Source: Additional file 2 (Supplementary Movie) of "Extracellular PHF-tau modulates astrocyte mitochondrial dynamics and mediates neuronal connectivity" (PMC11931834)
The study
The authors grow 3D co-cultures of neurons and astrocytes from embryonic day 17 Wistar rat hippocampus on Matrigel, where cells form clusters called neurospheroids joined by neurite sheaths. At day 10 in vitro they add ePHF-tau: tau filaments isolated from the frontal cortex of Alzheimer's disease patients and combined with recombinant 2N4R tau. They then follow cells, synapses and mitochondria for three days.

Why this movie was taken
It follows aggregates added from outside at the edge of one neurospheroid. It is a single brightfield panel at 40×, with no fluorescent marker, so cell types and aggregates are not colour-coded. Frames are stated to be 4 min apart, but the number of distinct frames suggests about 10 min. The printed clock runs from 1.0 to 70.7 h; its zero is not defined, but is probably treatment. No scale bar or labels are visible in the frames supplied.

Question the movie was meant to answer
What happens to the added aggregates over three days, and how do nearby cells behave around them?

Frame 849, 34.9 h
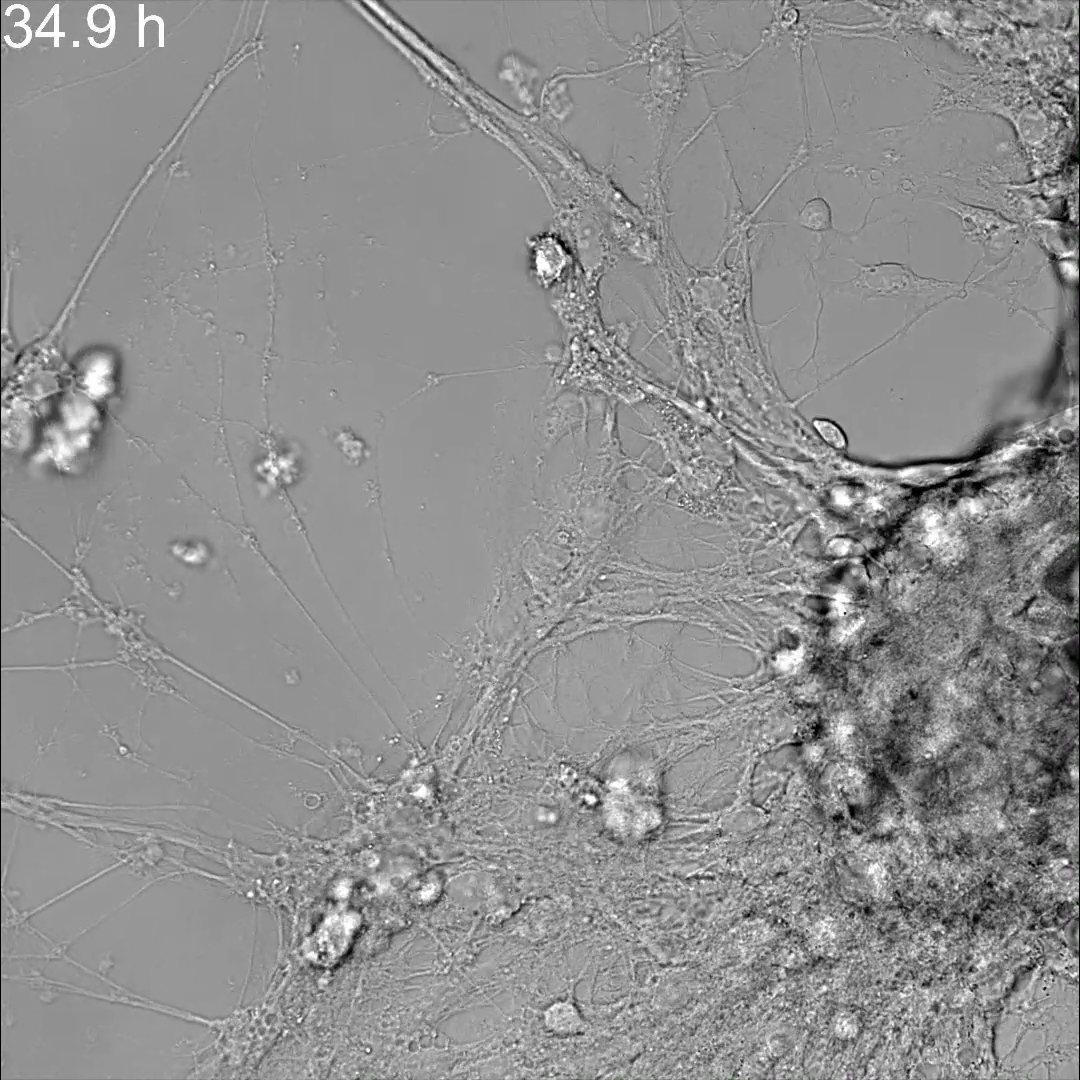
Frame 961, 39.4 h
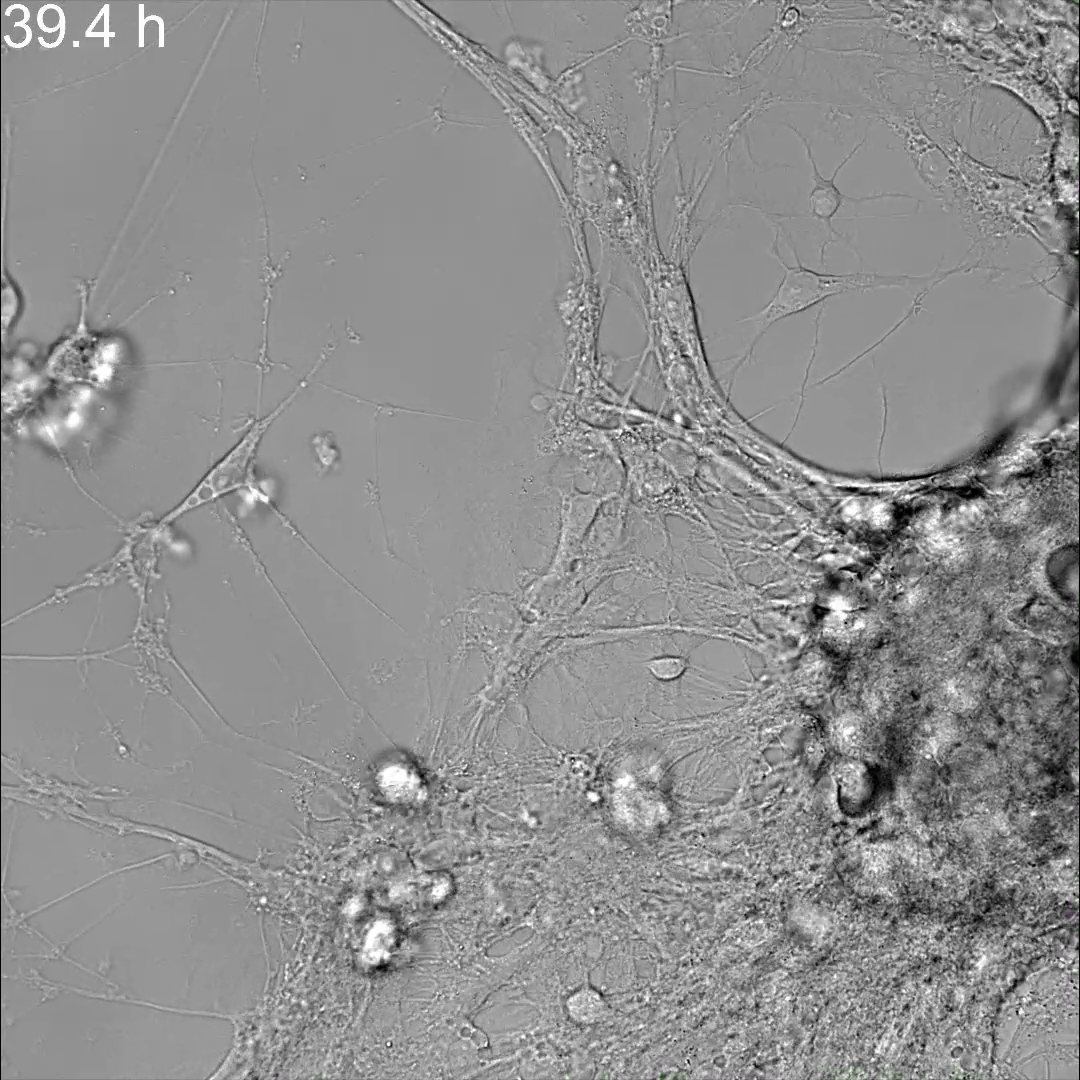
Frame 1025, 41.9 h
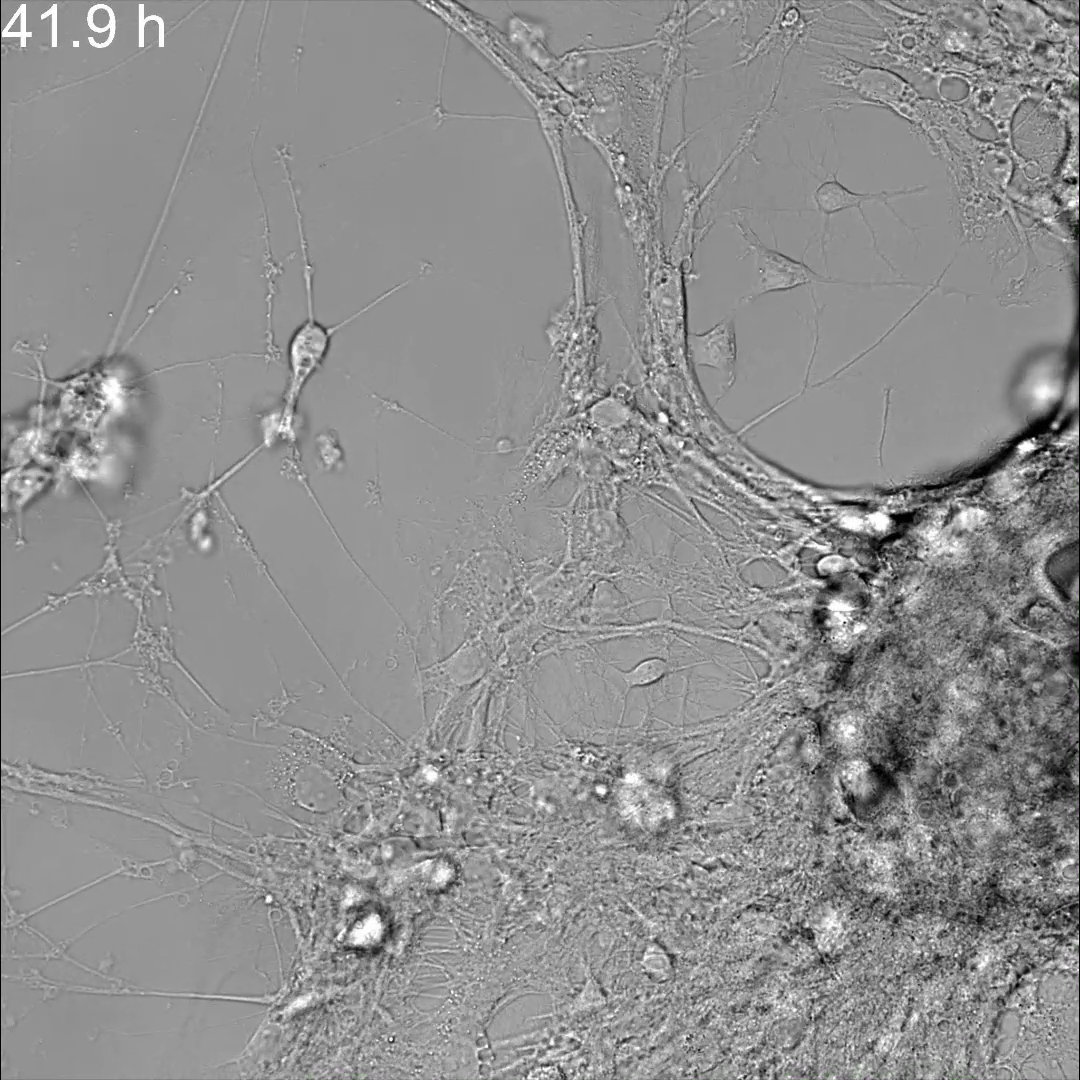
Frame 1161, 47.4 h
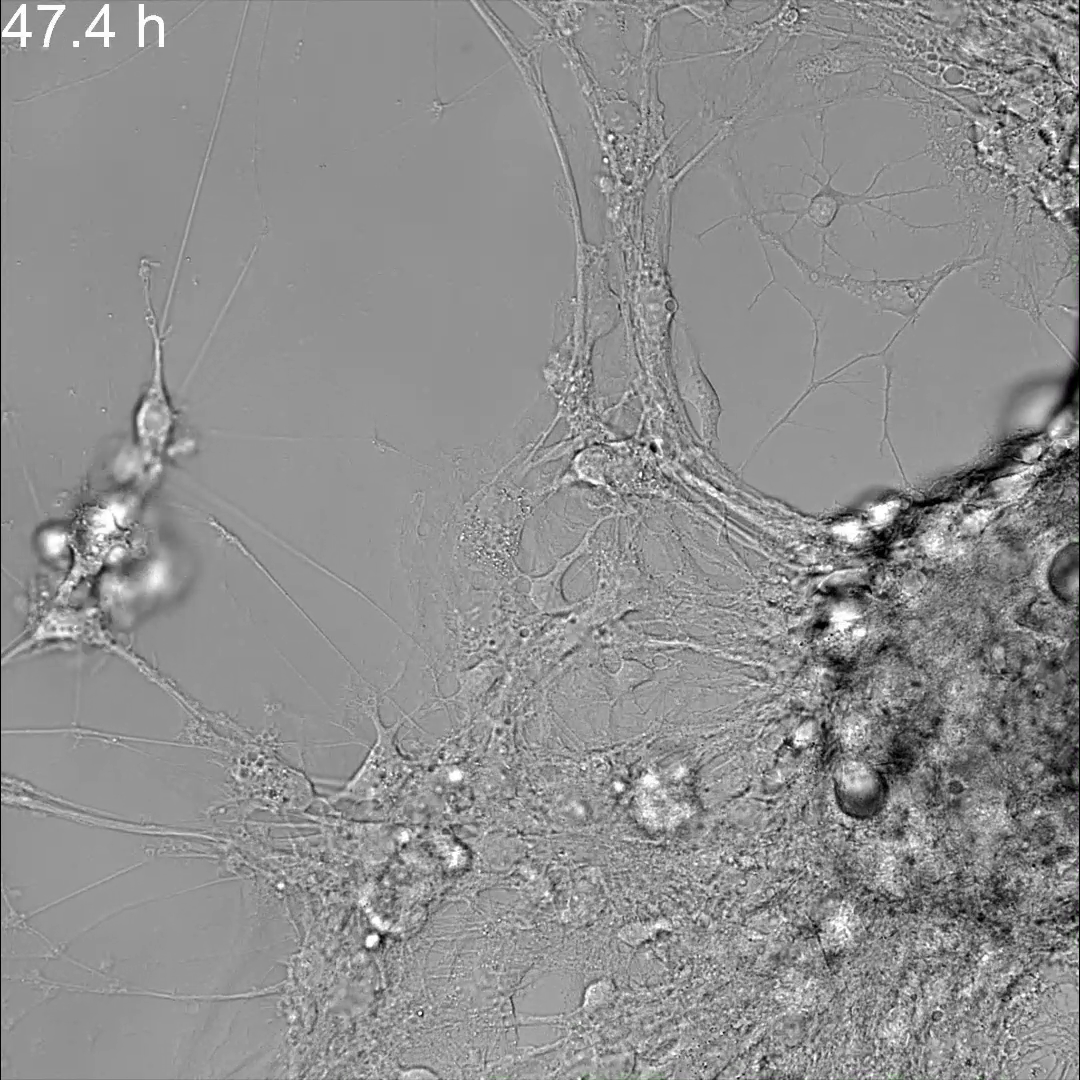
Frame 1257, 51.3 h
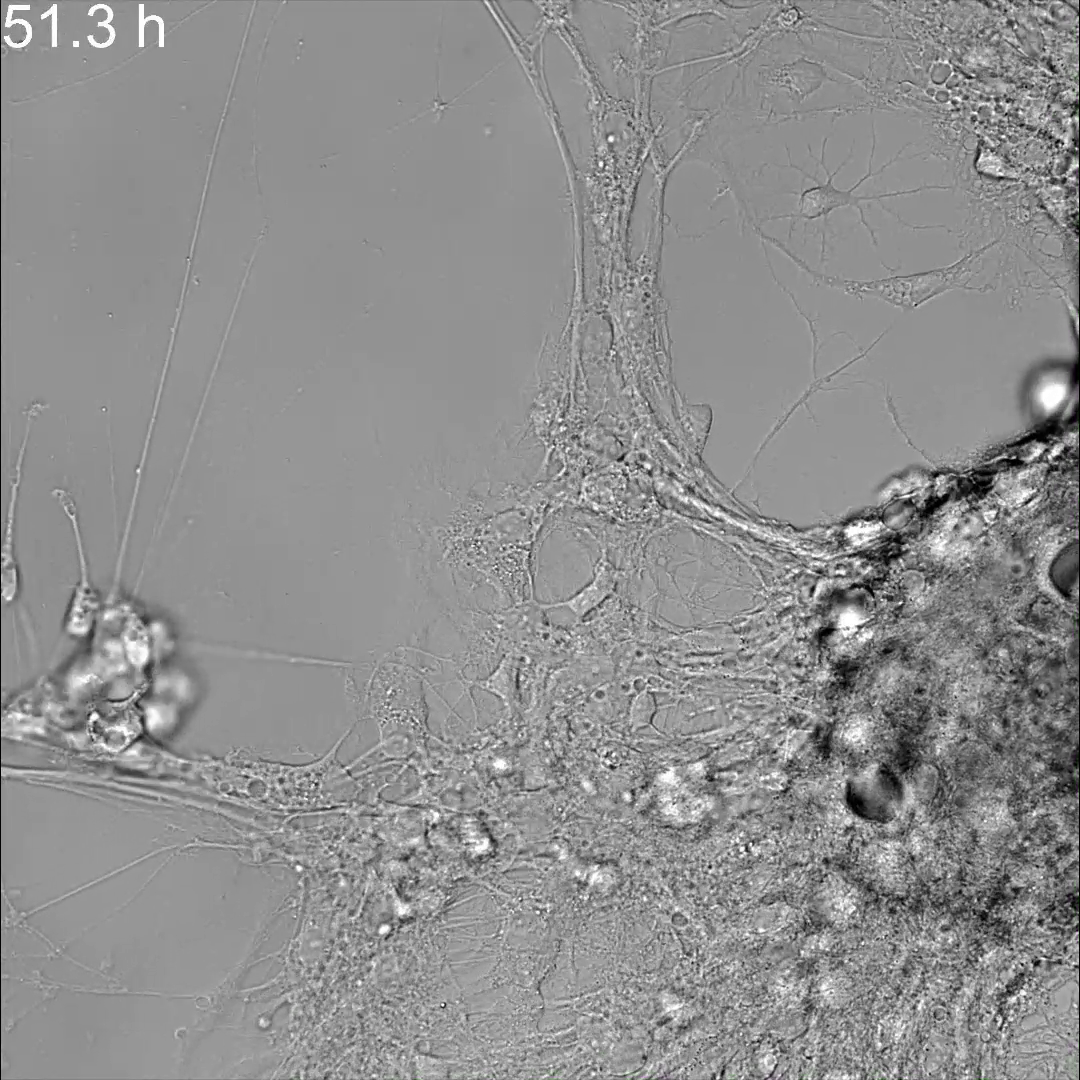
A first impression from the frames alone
One vacuolated process-bearing cell tows and reels in extracellular aggregate, delivering separate pieces to a shared node without visible engulfment. Seen: a vacuolated cell moves between the bead-like and rosette-like clumps, crawls away trailing a long straight process, then retracts and rounds while the rosette shifts along its path. Cell and rosette reach the outer cluster by about 44.7 h, and the last small clump is fetched by 46.4 h. The pieces stay visible outside the cell body. Inference: glia may clear a surface by external hauling, which depends on adhesion and contractility rather than phagocytosis. A loss-of-aggregate assay would score this as clearance although the material is only relocated. The cell type is unknown.

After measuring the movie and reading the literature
Cells drag some tau clumps into one heap
In one culture field, three small clumps of added tau left their places because cells with sticking, shortening arms moved them to one cell-covered heap, with no swallowing seen on the way, while other clumps in the same movie stayed put, were lost when an opaque strand crossed the field, or were reported as swallowed.

Three tests the wider claim needs could not be made: whether the clumps stay outside cells (no membrane dye or 3D), whether process retraction is the force (no inhibitor), and whether relocation lowers the paper's aggregate count (their regions and segmentation are not available). There is one field and no control movie.

What is seen is narrower. Of six clumps followed by eye in the left and lower field, three small isolated ones were moved to one cell-covered node between about 36 and 46.5 h. Two larger ones on the cell mat were not carried there, and one disappeared as an opaque strand crossed the field. Elsewhere the authors show a clump taken into a round cell (Fig. 1e).

The cleanest case is the last clump. It lay still for about six hours until a thin process of a slender, vacuolated cell touched it. In the next 0.6 h it travelled about 97-108 px (roughly 23-26 um) towards the cell, whose body moved about 17 px, while the median of the field's static patches moved 0-1 px. It stayed visible beside the cell for about another hour.

The other two do not fit the one-cell story. The bead-like clump was carried and pulled by that cell, then let go, and moved the opposite way into the node. The rosette moved about 25 um towards the cell, but in the main shortening step about 80% of the closure was the cell body coming back. Its final transfer followed contact by a process from the node, and several node patches shifted towards it. A dark-edged motile cell had also displaced it. Several cells therefore share the work.

Engulfment later, inside the node, remains about even odds; the node drifts to the frame edge. Cell type is unknown.

For the source paper, Fig. 1c is this field. Its boxed example of clearance is the bead-like clump, still attached to the cell at the time of the 36 h panel. The panel omits about 140 px on the left by registration, and at 60-61 h the node lies in that strip. This shows that one illustrated disappearance was relocation. It does not show that clearance is absent, nor how much of the count's fall (Fig. 1d) is merging.

Dragging by adherent processes is known: astrocytes do it with dead cells (PMC3312890). What is left as new is the same for added tau, shared by several cells and ending in a common node. pH-sensitive tau with a membrane dye in 3D would decide it.

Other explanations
1. Phagocytosis, clump carried inside. For: authors' legend; Fig. 1e shows a clump taken into a round cell in this experiment; 2D cannot exclude a thin cup. Against: last clump sits on the process tip and then beside the soma, bead clump is let go outside the cell. 0.15 for the hauling stage; about 0.5 for later engulfment in the node, untested.
2. Passive motion with neurites, gel or stage. For: neurites trail from the rosette; the network reorganises; some neurites shift 3-12 px. Against: median field motion 0-2 px while clumps move 36-108 px in different directions. Below 0.05 for the last clump, 0.15 as a contribution for the rosette.
3. Dark-edged, microglia-like motile cell. For: displaced the last clump earlier, displaced and reshaped the rosette. Against: not at the clumps during the last-clump reel-in or when the bead and rosette were taken. 0.15 as a main cause; a real contributor.
4. Movement and contraction of the node itself. For: node patches shift about 13-19 px towards the rosette during its final transfer; the bead moved to the node after the vacuolated cell let go. Likely part of the final transfer of rosette and bead (0.7), so other cells share the work.
5. Non-cellular loss. True for the C-shaped clump (frames 568-577), not for these three.

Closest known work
NEAREST, opened (passages): PMC3312890, scratch-injured neural cultures. Astrocyte processes adhere to dead cells and drag them to the cell body; a video legend has a neuron pull a dead cell in by a process, after which an astrocyte collects the corpses. Same: contact, adhesion, dragging, gathering, even collection by a second cell. Differs: dead cells, described as ending in engulfment; astrocytes do not migrate. LEFT AS NEW: added tau clumps as cargo, moved to a shared multicellular node, and the consequence for reading a count or cropped field as clearance.
PMC10276914, opened (passages): human astrocytes with tau fibrils; transfer of already ingested tau between astrocytes. Differs: intracellular cargo.
PMC8173980, opened (passages): astrocyte-microglia transfer of alpha-synuclein, amyloid-beta; no external hauling in passages read.
PMC7782792, not opened (search result): integrin alphaV/beta1 binds tau on astrocytes; possible adhesion.
PMC11621353, not opened (search result): microglia seed and reshape plaques in vivo.

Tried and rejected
Updating-template tracking failed for the last clump (locked on the passing cell). One-cell account rejected for the bead and final rosette transfer. A general claim that clumps in this movie are relocated was rejected: 2 of 6 were not carried to the node, 1 was lost as a strand passed. Not run: lead-lag of process length against rosette (keyframes too coarse, soma return dominates); conservation of aggregate in the node (thick, out of focus, mixed with cells); re-count with the authors' segmentation (not available); a no-tau control movie (none). Searches found no tau or amyloid clump towed outside cells; searches on filopodial pulling and efferocytosis gave nothing closer.

